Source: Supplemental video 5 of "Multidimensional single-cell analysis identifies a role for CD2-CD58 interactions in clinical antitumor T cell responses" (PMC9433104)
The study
The authors film individual human CD19-specific CAR T cells with tumour cells in nanowell grids (TIMING) and relate contact, movement, killing and cytokine secretion to molecules on both cells, including CD2 on T cells and its partner CD58 on tumour cells.

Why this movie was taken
It is part of a comparison of CAR T cells against the human diffuse large B cell lymphoma line HBL-1, which lacks CD58, and HBL-1 transduced with the long form of CD58. This movie shows the CD58-expressing version: one nanowell with one healthy donor-derived 19-28z CAR T cell (effector) and two HBL-1-CD58+ cells (targets). Single panel, fluorescence over a transmitted-light view. Colour key: blue, effector label (it looks violet in the frames); red, target label; green, annexin V, which reports apoptosis. Images every 5 min for 6 h; the printed clock is hh:mm; playback 900x. Scale bar 20 µm. Text at the right is added by the authors.

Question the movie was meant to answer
How does a single CAR T cell interact with CD58-expressing tumour cells over 6 h, and does either target become annexin V positive, and when?

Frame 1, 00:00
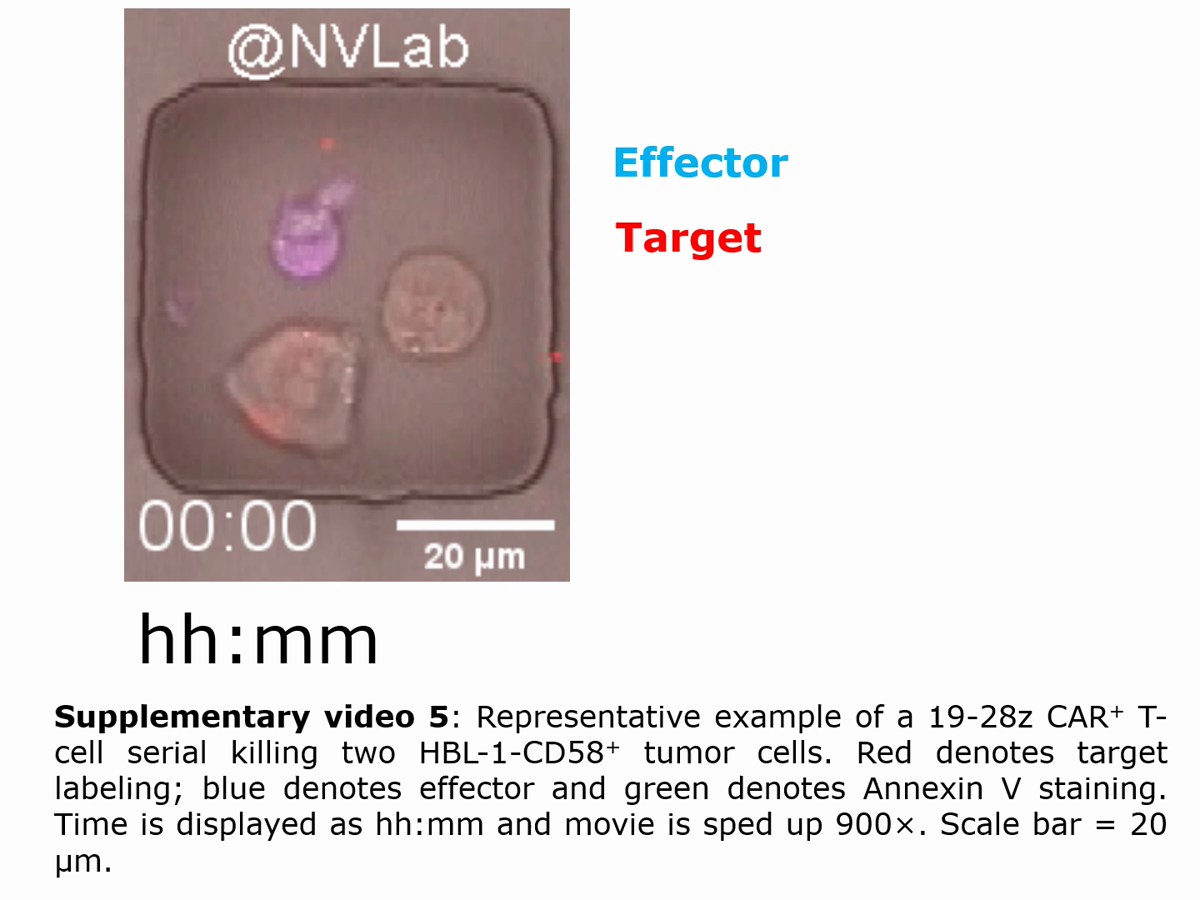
The CAR T cell shares a closed nanowell with two living HBL-1-CD58+ lymphoma cells and has not yet engaged either one. Its 19-28z receptor recognises CD19 on these B cells and signals through CD28 and CD3-zeta domains. In T cells generally, such recognition halts migration, builds a synapse and polarises perforin- and granzyme-loaded granules toward the target. CD2 on the T cell binds CD58 on the tumour cell, adding adhesion and costimulation; parental HBL-1 lacks that ligand, so restoring it tests how much the CD2 pathway contributes to contact and killing. Confinement lets any death be related to this one effector.

The T cell appears polarised and probably motile, with a compact body about 9 µm across and a narrow labelled extension pointing away from the larger target. That extension could be a trailing uropod, which would mean the cell is heading toward that target, but one frame cannot give direction. A gap of roughly 5–7 µm separates it from each target. One tumour cell is round, about 13 µm wide; the other is larger and angular, suggesting an active cortex or spreading. Neither shows annexin V, so phosphatidylserine is not detectably exposed and both start as non-apoptotic by this reporter.

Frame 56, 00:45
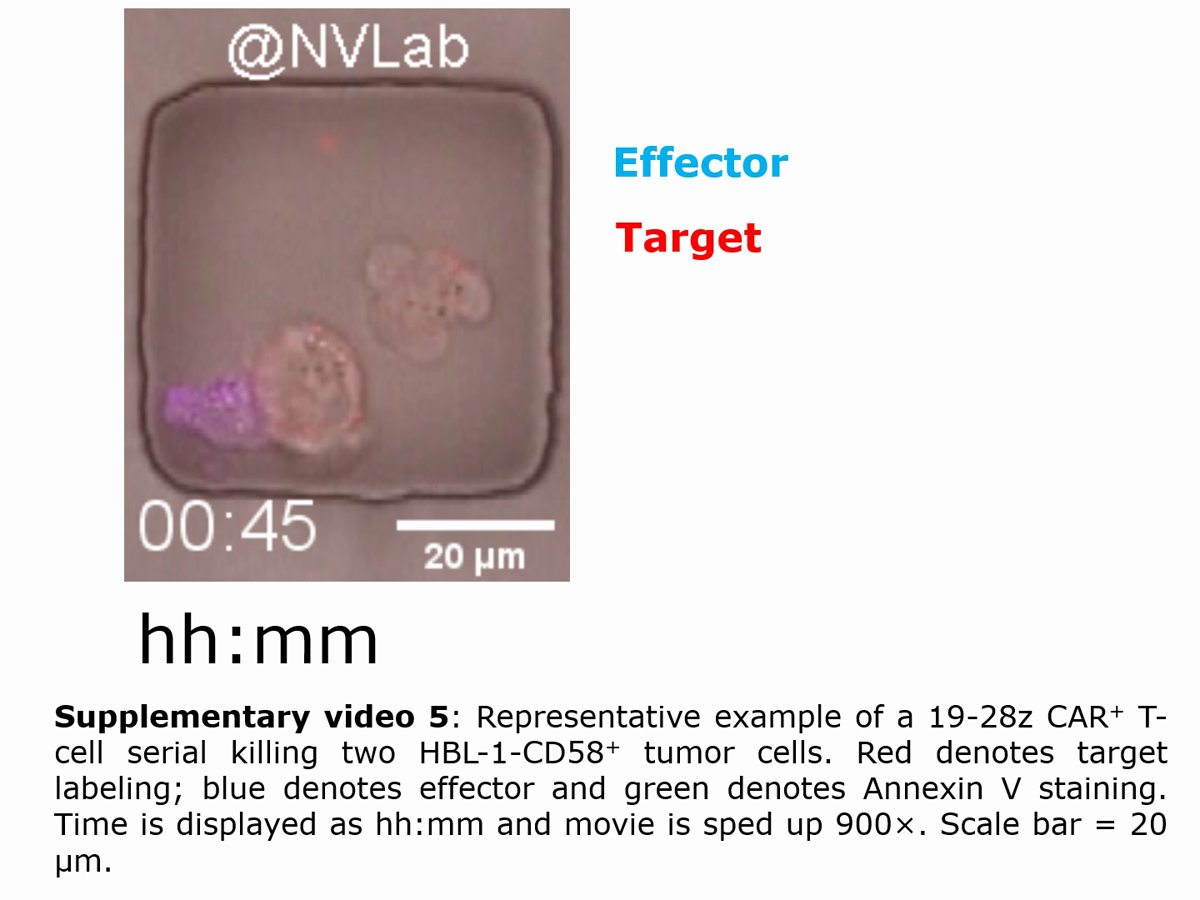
The CAR T cell has found its first target and is now conjugated to the larger tumour cell, after a first touch that did not hold. It first moved away toward the wall, contrary to my guess from its opening shape. It then searched while elongating and changing direction, and its tip reached a large bleb on the bigger cell at about 00:35. By 00:40 the two are about 2 µm apart again, with the T cell stretched along the wall and its narrow rear trailing. By 00:45 it has turned, shortened and pressed a broad front against the cell. This fits a probing contact followed by a switch from migration to adhesion, probably with CD19 recognition by the CAR and CD2-CD58 binding together stabilising a synapse, though neither receptor nor granule delivery is visible.

Both tumour cells threw out large membrane blebs by 00:30, before any visible T-cell contact; the untouched smaller cell rounded up again, then blebbed anew. With no annexin V, this reversible blebbing is probably actomyosin-driven cortical activity, so blebs alone cannot mark a lethal hit here.

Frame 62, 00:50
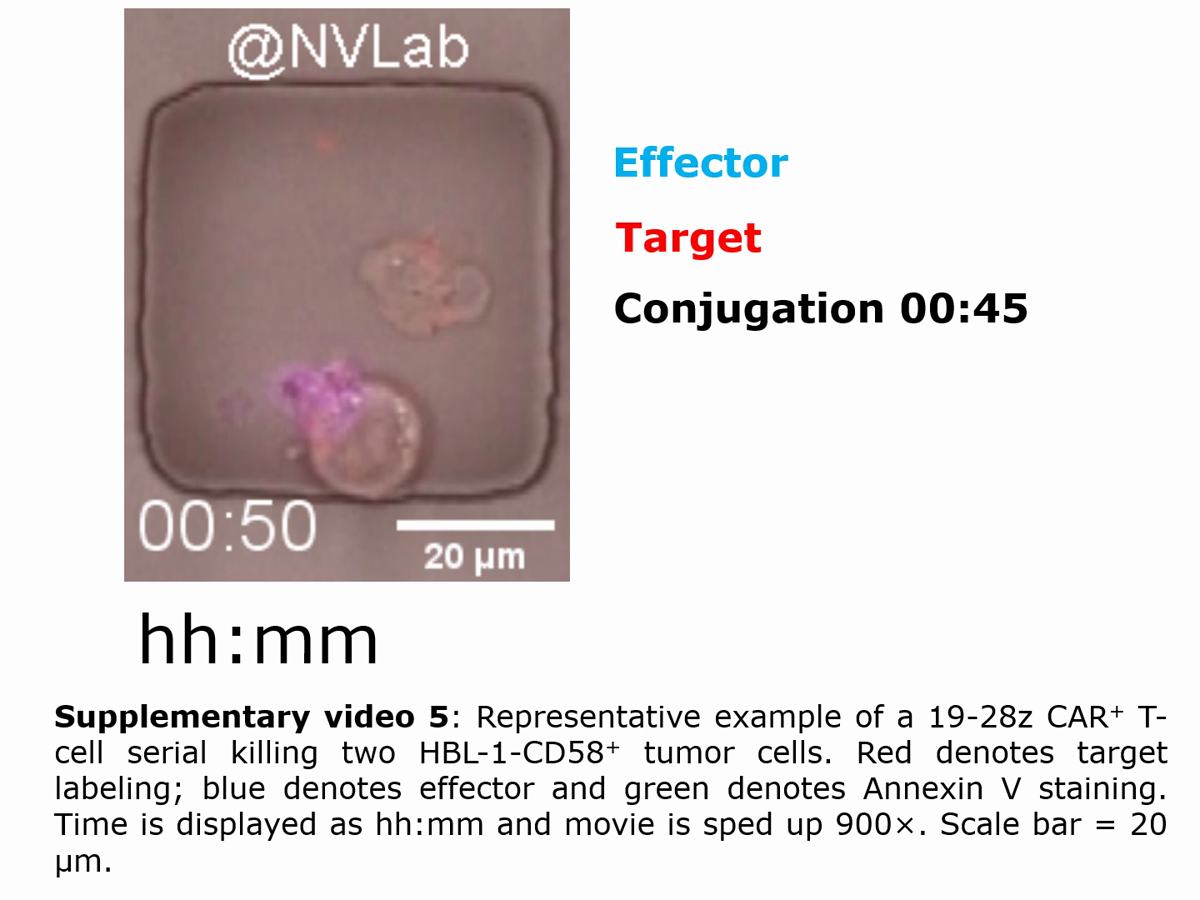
The CAR T cell holds on to its first target while the contact is still being rearranged. The pair has moved as a unit: the tumour cell travelled about 10 µm to the well wall, and the T cell swung round to its opposite-wall-facing shoulder, where it now overlaps the target's edge. The second tumour cell barely moved, so T-cell traction is a likelier cause than fluid drift. Staying attached through this displacement supports real adhesion, probably through CAR-CD19 and CD2-CD58 binding, with LFA-1 integrin a likely contributor.

The T cell has lost its tapered shape and become compact and lobed, which suggests that its actin is reorganising around the contact rather than settling into a static synapse. The engaged target remains round and intact, without annexin V, so any lethal signal has not yet produced detectable phosphatidylserine exposure. The untouched target has drawn in some blebs, further evidence that its blebbing is reversible.

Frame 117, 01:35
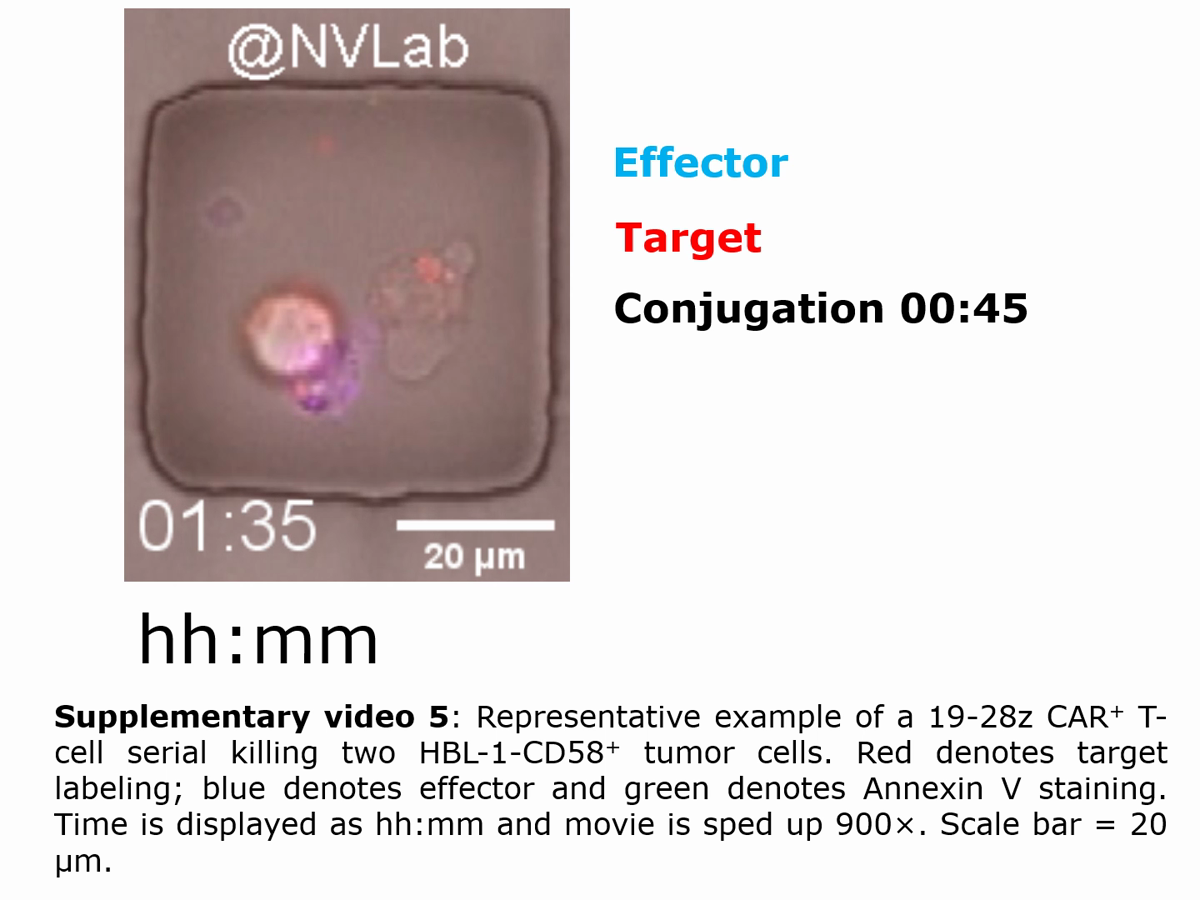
The CAR T cell keeps its grip on the first target through about 45 more minutes of shape change, and that target shrinks and stops blebbing, though it is not yet apoptotic by the reporter. It still throws out large blebs at 01:00 and 01:05, is drawn into a teardrop at 01:10 with its label gathered at the tip the T cell holds, then becomes round and smooth. Its diameter falls from about 16 to about 13 µm by 01:20. This could be early apoptotic volume loss after a lethal hit, although retracting or shedding blebs and a less flattened shape would also reduce it.

The T cell spreads over the target by 01:05, stretches to an end-on attachment by 01:20, then contracts. The target swings roughly 20 µm around it by 01:25, back about 15 µm by 01:30 and out again about 13 µm by 01:35, while the T cell moves much less. Loose material moved under 2 µm during the first swing, so the T cell probably anchors and pulls, with CAR-CD19 and CD2-CD58 as plausible tethers of a mobile synapse.

The target's glow at 01:35 comes with a blurred edge, so it has probably been lifted out of focus. Annexin V remains undetectable. The T cell also extends faintly toward the second target, which is still blebbing, but contact is uncertain.

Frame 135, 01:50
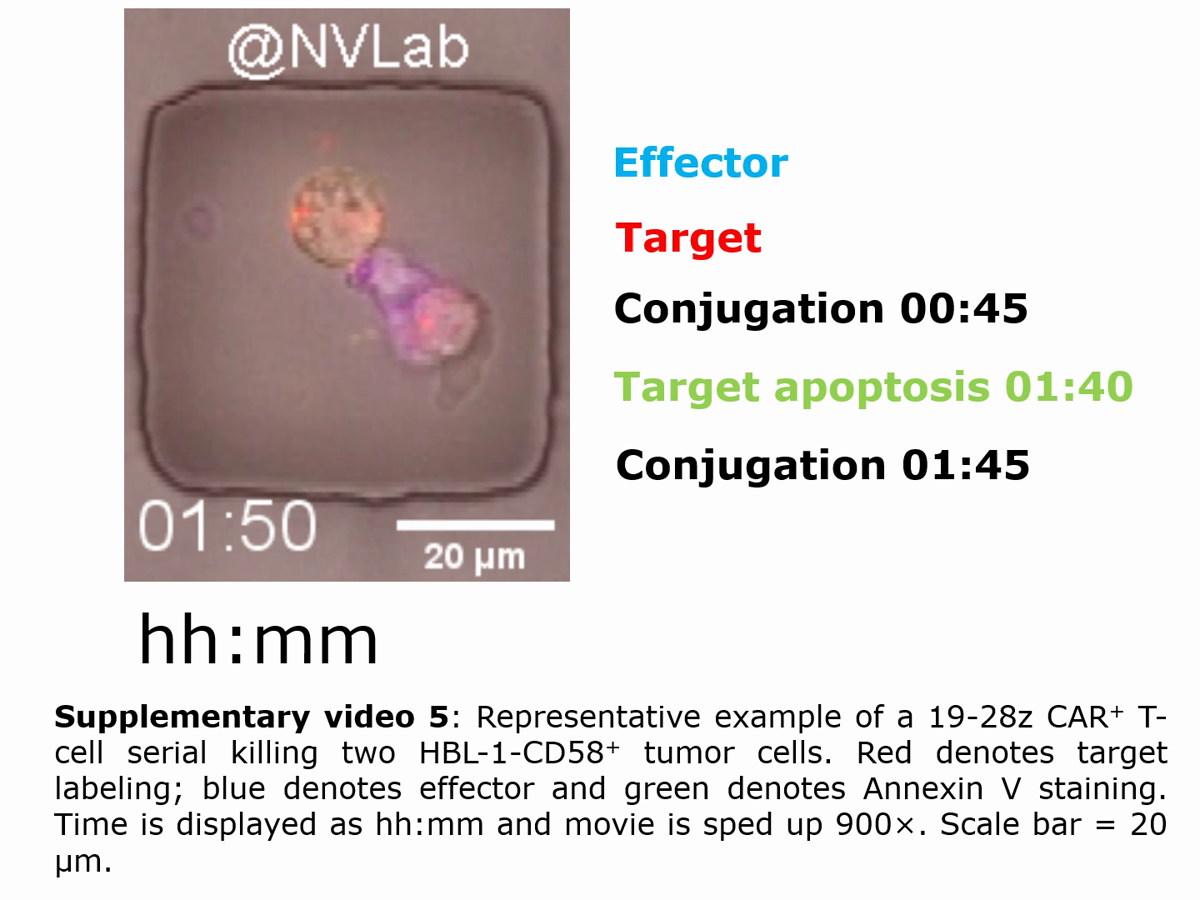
The CAR T cell has delivered a lethal hit to its first target and is already engaging the second. At 01:40 the first tumour cell becomes mottled and takes on a faint annexin V signal, the time the authors mark as apoptosis, so phosphatidylserine is exposed about 55 minutes after conjugation. Perforin and granzymes activating caspases is the probable route. The cell's earlier shrinkage and loss of blebs now look like early steps of this death; its glow at 01:35 has gone and its size is unchanged, so that was probably focus rather than condensation.

The T cell has moved its body onto the second target by 01:40, though the authors date that conjugation to 01:45. By 01:50 its broad front wraps the tumour cell, while its narrow rear still touches the dying one, which has travelled about 20 µm, probably dragged by this tether. The T cell thus seems to build a new synapse before fully releasing the old contact; CD2-CD58 adhesion may help, but this movie alone cannot test that.

The second target has compacted, with a pale bleb on its far side, but shows no clear annexin V. Given its earlier reversible blebbing, this is not yet evidence of death.

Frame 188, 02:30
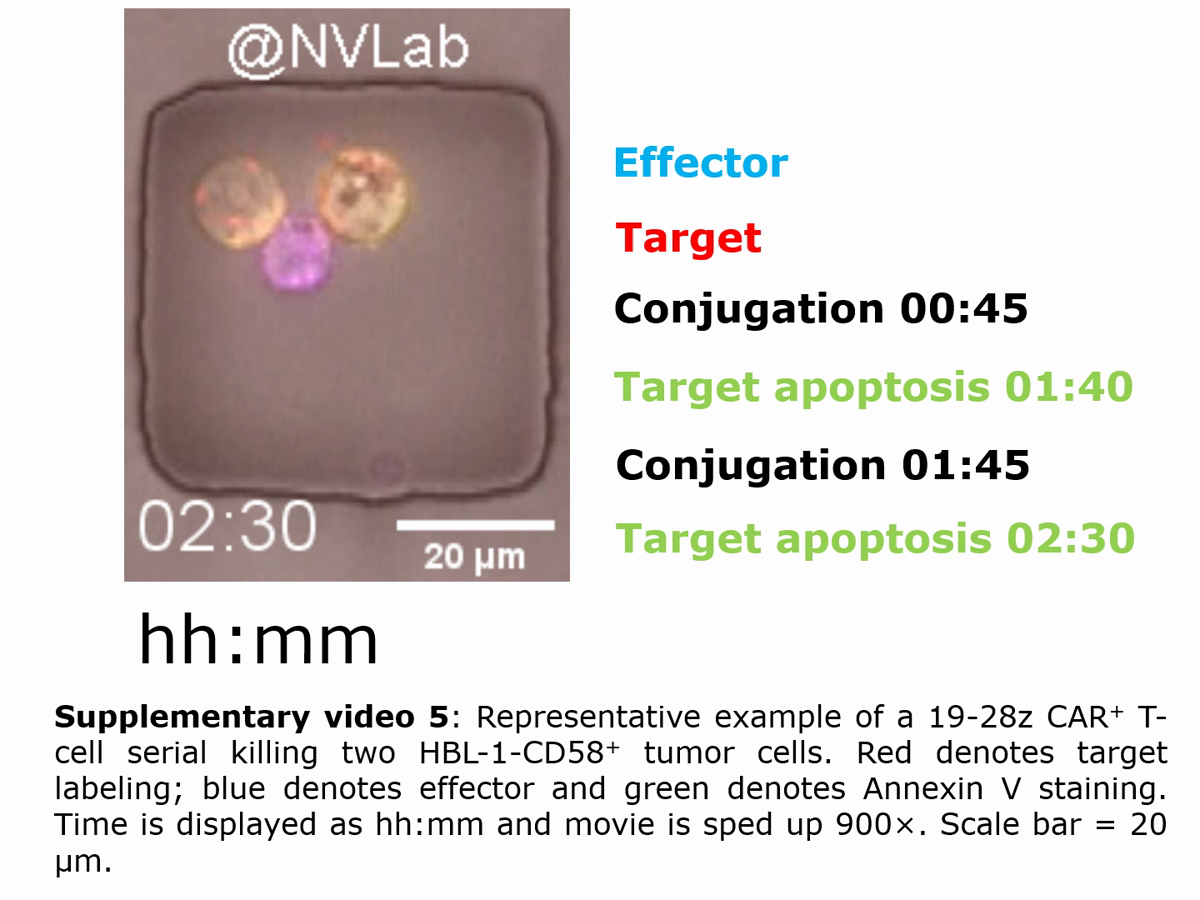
The CAR T cell has now killed its second target as well. Annexin V is clear on that tumour cell at 02:30, the authors' mark, about 45 minutes after conjugation, and it is two to three times stronger on the side facing the T cell than on the far side. Phosphatidylserine exposure thus seems to begin near the synapse. Perforin alone can make target membranes flip phosphatidylserine outward within minutes (PMC3171411), so this may mark where granules were delivered, though caspase-driven exposure or rotation of an uneven cell is possible. The signal on the first target has strengthened. The two delays are similar given 5-minute sampling, so the T cell kept enough lytic capacity for a second hit.

The second target was still blebbing at 01:55 but was round, smooth and smaller by 02:00–02:05, about 12 µm rather than 14. The first target also rounded and shrank before annexin V appeared, which suggests a shared early step of dying, though untouched cells also retracted blebs earlier.

The T cell stretches to about 20 µm at 02:10, holding the second target at the wall while its other end briefly leaves the dying first cell. By 02:15 it has shortened and drawn the target back, probably by actomyosin contraction, with some help from flow possible. By 02:30 it is round, annexin V negative and still touching both.

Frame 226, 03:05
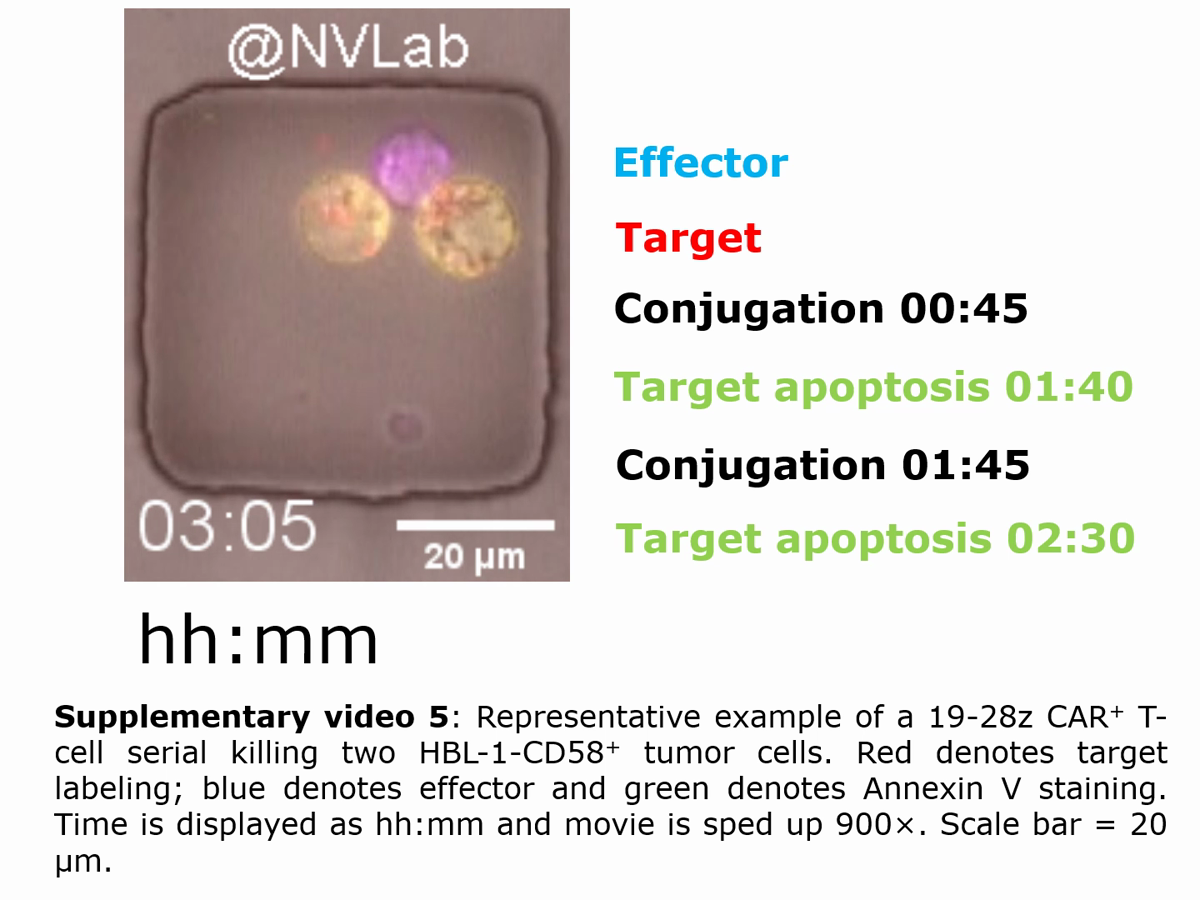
The CAR T cell outlives both kills and stays with the two dying tumour cells, although no living target remains to hold it there. At 02:35 it pulls away from the first target while keeping the second. By 02:50 all three cells are clustered. At 02:55 it lies blurred in the opened gap beside the wall, and by 03:00 it is on the opposite side, lodged between the two targets. The larger, mottled first target keeps its side, so the T cell probably crawled between or over the pair rather than the cluster simply rotating. Loose material also drifts in the well, so flow may have helped move the group.

CD19 and CD58 probably persist on the dying cells, allowing continued adhesion. In other cytotoxic T cells, target caspase activity promotes release (PMC6470706), so this contact may be a weakened, mobile one.

Annexin V strengthens at the second target and spreads: a crescent against the T cell at 02:35–02:40 gives way to signal around the whole cell by 02:50. Phosphatidylserine exposure has therefore probably extended from the contact side outward as apoptosis progresses. Both targets remain round and unfragmented, though the first carries a small marginal knob, while the compact T cell stays annexin V negative.

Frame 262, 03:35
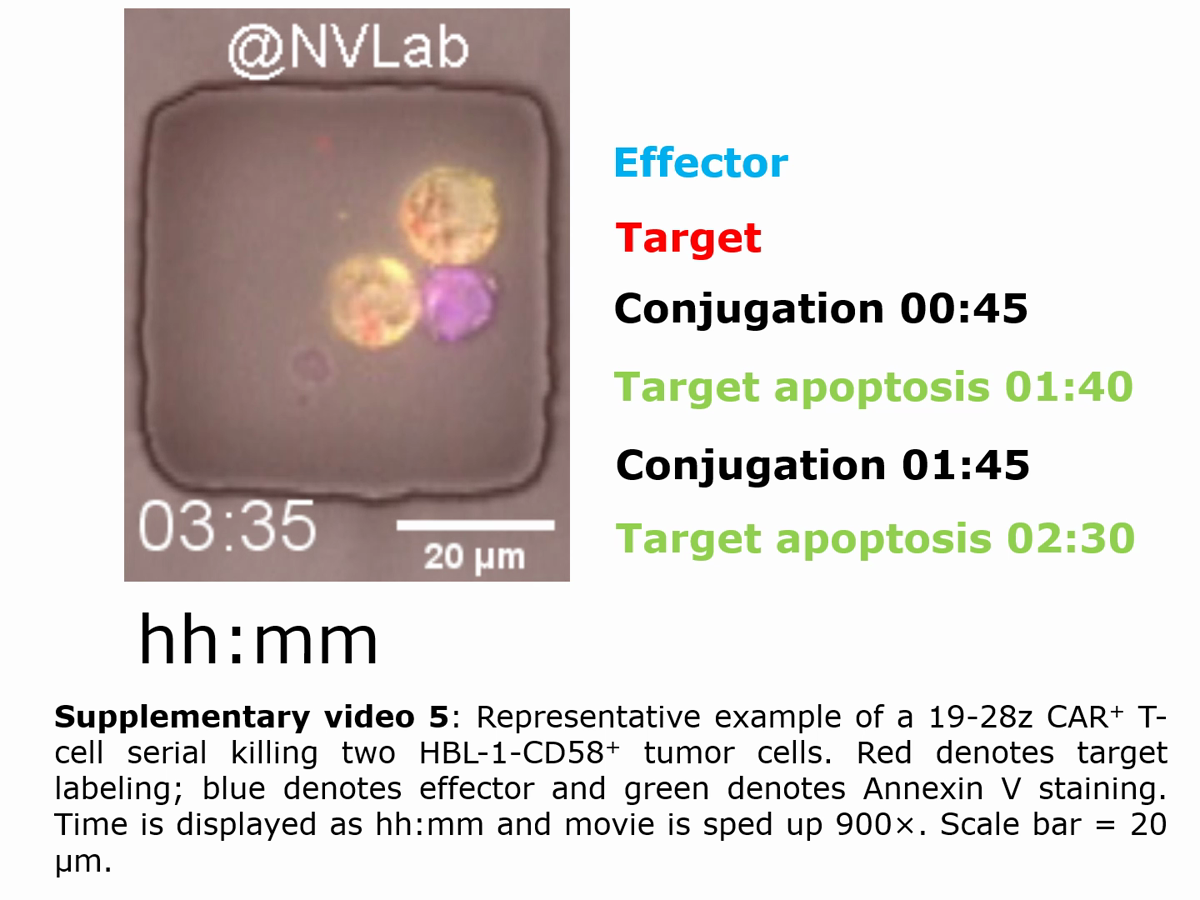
The CAR T cell stays alive and mobile, and keeps handling both dying targets about an hour after the second kill. At 03:05 it bridged a gap between them. At 03:15 it pushed between them, blurred as if above or below their plane, then backed out; by 03:20 it had settled against both and the tumour cells were touching, which suggests it drew them together, probably by actomyosin contraction through adhesive contacts. It held this arrangement until 03:25, wedged between them again by 03:30 and emerged on the opposite side of the pair by 03:35. The second target swung about 9 µm one way and about 13 µm back during this passage while the first moved much less, so traction is plausible, although flow or passive rolling could contribute. Residual CD19 or CD58 may sustain the contact; renewed lytic signalling cannot be inferred.

Both tumour cells remain annexin V positive, round and unfragmented. The first still carries the small knob at its margin first seen at about 02:25, unlike its earlier reversible blebs, perhaps a late apoptotic protrusion that a failing cortex cannot retract. Its label is also uneven, leaving a smooth paler region inside. The T cell shows no annexin V, so it has survived its own attacks.

